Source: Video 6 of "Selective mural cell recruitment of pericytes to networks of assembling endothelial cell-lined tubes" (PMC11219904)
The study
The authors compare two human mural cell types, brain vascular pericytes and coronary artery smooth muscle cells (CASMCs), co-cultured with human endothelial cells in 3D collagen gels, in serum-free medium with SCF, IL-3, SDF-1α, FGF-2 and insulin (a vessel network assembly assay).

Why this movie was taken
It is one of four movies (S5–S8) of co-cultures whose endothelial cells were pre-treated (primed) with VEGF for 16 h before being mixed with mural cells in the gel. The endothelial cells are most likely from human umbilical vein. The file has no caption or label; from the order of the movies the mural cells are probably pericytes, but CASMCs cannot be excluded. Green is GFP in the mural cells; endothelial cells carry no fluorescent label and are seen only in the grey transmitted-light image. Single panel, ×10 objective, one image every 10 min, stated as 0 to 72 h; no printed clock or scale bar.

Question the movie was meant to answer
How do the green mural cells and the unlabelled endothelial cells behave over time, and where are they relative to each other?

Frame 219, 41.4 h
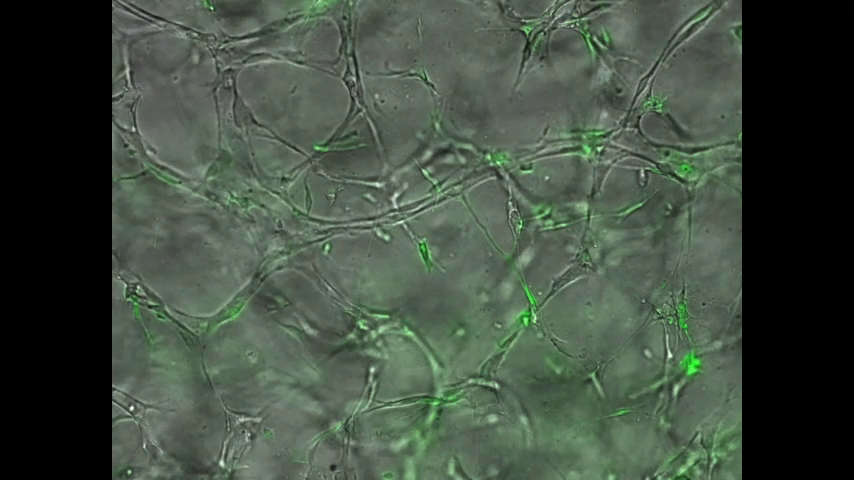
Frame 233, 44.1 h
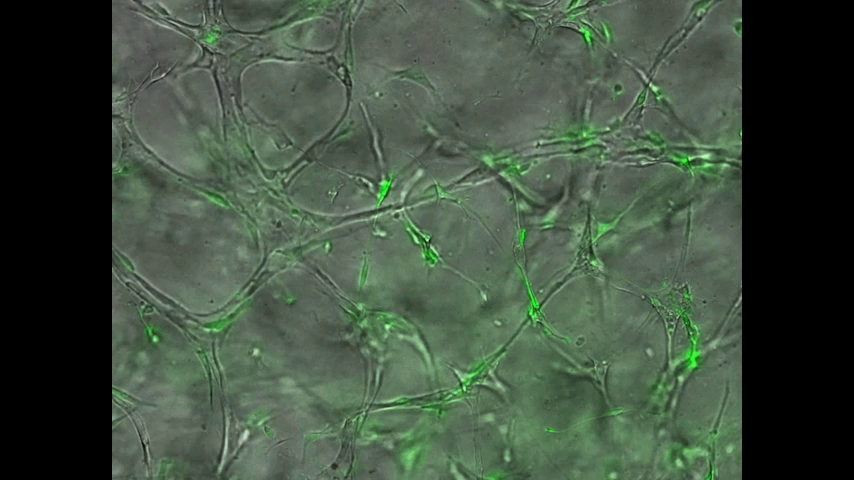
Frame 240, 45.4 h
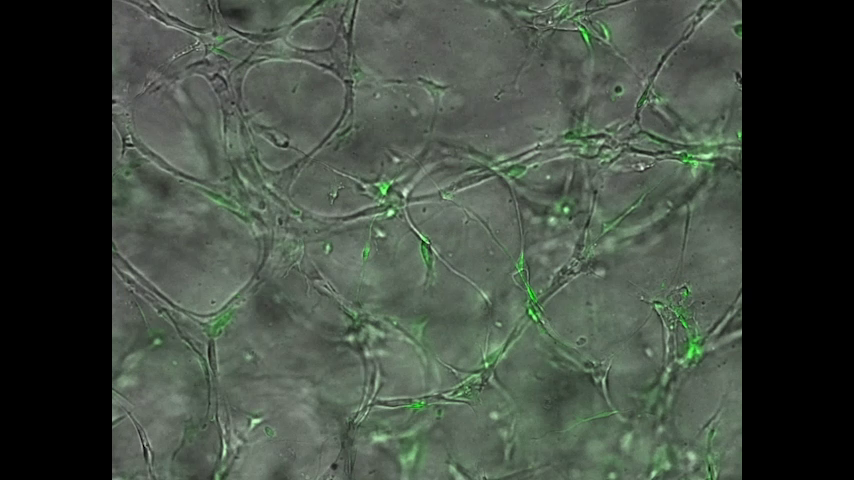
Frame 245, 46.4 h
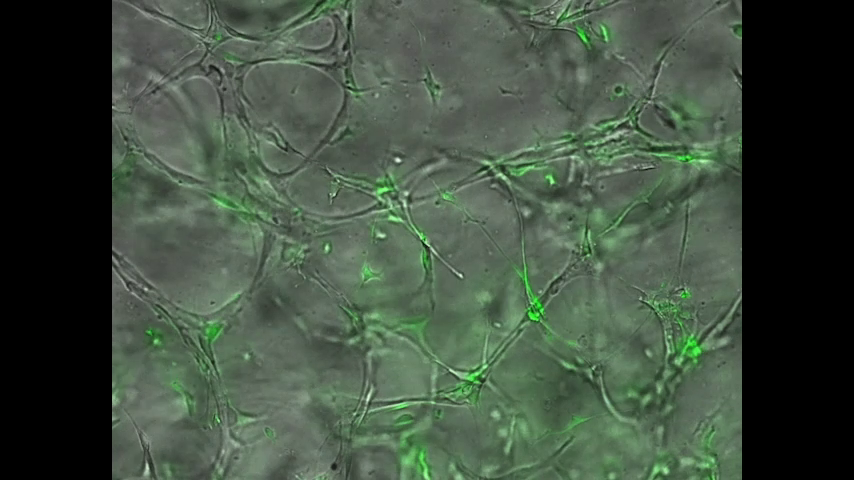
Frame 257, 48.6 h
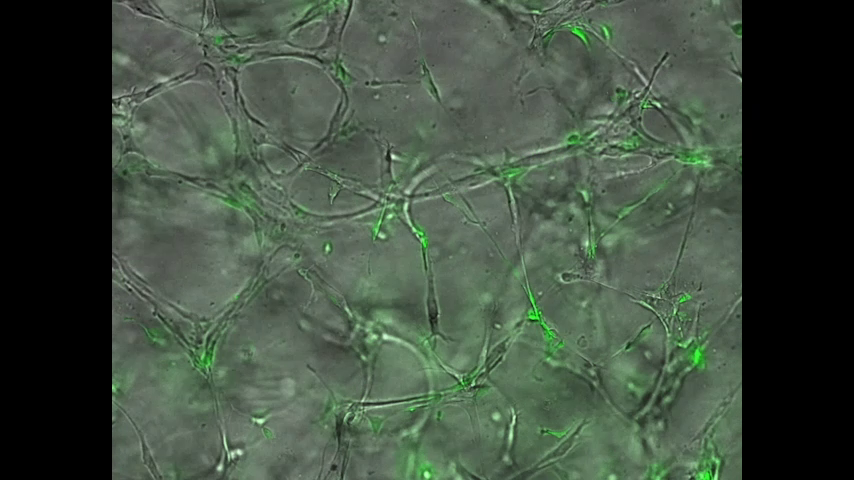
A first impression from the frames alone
A late endothelial cord rebuilds almost exactly on the line of a diagonal link lost 12–20 h earlier. Seen: at 41–46 h an unlabelled arm runs from the granular apex node to the spindle's junction, and a second segment continues down the same diagonal. The upper segment breaks at about 47 h and the lower at about 55–56 h. By 67–70 h a broad, paired-edged cord occupies nearly the same line through both former segments, passing a small dark body left near the apex. Known: endothelial cells cut MT1-MMP-dependent guidance tunnels in collagen and can reuse them. Inference: the gel keeps a record of the lost link for many hours, so pruning may be reversible because the path persists even when the cells leave. This recasts the repeated break-and-repair as cells moving over a longer-lived matrix map. Aligned collagen, a cell thread too thin to see, or the persistent GFP-positive cell at the apex could also guide the regrowth.

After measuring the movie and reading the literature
Lost vessel link regrows along its surviving thread
In one lab-grown vessel network a link that seemed to vanish came back on the same line, but a hair-thin thread marked that line for much of the gap; in one link of a sister movie the regrowth followed the old path with no thread detectable.

What cannot be tested comes first: these movies have no matrix or endothelial membrane label, no depth and no inhibitor, so the cause of the regrowth is open.

The late cord is real and lies where the first reader put it (one link). Debris beside it moves at most 4 px, and kymographs place the cords of 34-47 h and 65-72 h in one band within about 8 px, in 3 of 3 sub-segments.

The history between differs from the description. The upper arm thins at 47-48 h, leaving a hair-thin line that is visible at 51-52 h. It thickens to a full cord from 52 to 55 h, thins again, and from 56 to 63 h is marked by a straight thread through the junction. The line is continuous by 63.6 h and broad by 67 h. The lower segment loses its cord at about 51 h and is bypassed for a time by another cord. So there was no 12-20 h absence; cord-free periods were about 5 and 8 h above and 12.5 h below. Against a continuous thread, its contrast falls below the background limit at 49-51 and 59.8-62.9 h.

For this link I favour thickening along a remnant thread between surviving anchors, about 60%. The thread has no GFP excess. Straight geometry may contribute and was not tested against random paths.

A thread is not always needed. In one S8 link the cord withdraws, no thread is detectable for about 6 h in 6 of 6 time windows by a measure that does detect the main-movie thread, and the cord returns at the same offset, 6 versus 5 px. This is 1 of 12 candidates inspected; most of the others failed. In 6 of 6 movies, places that lost a cord regain one 1.47-2.36 times as often as places 3-9 px aside, with debris masked and intervals above 1. Focus flicker remains possible, and only 2.4-4.0% of lost pixels are refilled at 12 h, so exact return is uncommon.

The source paper uses these movies only for mural-cell recruitment; Figures 4 and 5 show fixed endpoints. The same laboratory describes tunnels that cells can later use without MT1-MMP, and recovery of partly regressed vessels or tracks left after regression is known in vivo. This is a new in vitro case of a known kind. Hours assume 0-72 h; about a quarter of frames are near-duplicates.

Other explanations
1. Persisting cell-free track (guidance tunnel, sleeve or aligned collagen): about 20% as sole cause here, about 45% as contributor. For: one S8 link. Its cord has contrast 18.8-20.8 before; over the middle 60 px it is 0.4-1.8 in 6 of 6 windows from frame 304 to 338 (57.6-64 h; background 95th percentile 3.6-4.2), then 9.8-25.7 at an offset of 6 px versus 5 px before. The same measure gives 5.9-12.2 on the main-movie thread, so such a thread would have been detected. Also, pixels that lost a cord regain one more often than pixels 3-9 px to the side, after masking debris, in 6 of 6 movies: ratios 2.36 main, 2.31 S5, 1.97 S1, 1.67 S2, 1.47 S7, 2.07 S8, all 95% block-bootstrap intervals above 1. Against: S8 is 1 of 12 inspected top candidates, found by searching, and most of the 12 were focus or lateral shifts or neighbouring cords; focus flicker was not removed from the statistic; only 2.4-4.0% of lost pixels are refilled at the 12 h sample, so exact return is uncommon.
2. Straight line between fixed anchors: about 15% alone, a likely contributor. For: both ends persist and the old link is nearly straight; no randomised-path test with fixed anchors was made. Against: at 52-55 h the same upper arm continued to another cord. The regrowing S8 tip came down from one end.
3. Mural process as guide: below 5%. GFP on the upper thread is about zero; S8's green cells stay mostly in place.
4. Registration or focus artefact in the main event: below 5%. Nearby debris is stable; depth cannot be tested.

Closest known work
Nearest: PMC9441561 (opened at passages; same laboratory): tunnels are matrix-free spaces made by MT1-MMP; once formed, endothelial cells migrate and remodel without MT1-MMP (citing Stratman 2009). Same: system and lasting path. Left as new: single links followed through withdrawal and return on the same line, one with and one without a detectable thread.
PMC6863948 (opened at passages): rat cornea; partly regressed vessels reactivate rapidly, emptied sleeves are not reused after 30 days; cites Mancuso 2006 for reuse of sleeves in tumours after 7 days. Differs: in vivo, days to weeks.
PMC3655287 (opened at passages): endothelial islands bridged by collagen IV/pericyte tracks; not tracked over time.
PMC4401640 (opened at passages): regression as anastomosis in reverse, empty collagen IV left; no regrowth in the passages read.
PMC8484481 (abstract only): collagen fibres guide capillary regrowth in zebrafish fin.
PMC9786993 (abstract only): migrating cells leave long retraction fibres.

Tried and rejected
Break of the lower segment at 55-56 h: rejected, about 51 h. A 12-20 h absence: rejected.
Population test: regain/matched-null ratios 1.43-2.01, 1.48-3.87 in longer-ridge forms, lateral profile, and 1.47-2.36 with debris masked. Thread persistence does not explain it: ratios rose, not fell, when faint ridges in the gap were excluded, which goes against my thread reading as a general rule. It is still not proof of memory: focus flicker remains, and 12 hand-inspected top events were mostly focus, lateral shift or neighbouring cords.
Not run: fixed-anchor random-path test, exhaustive count of breaks and repairs, time-order control. First script failed.

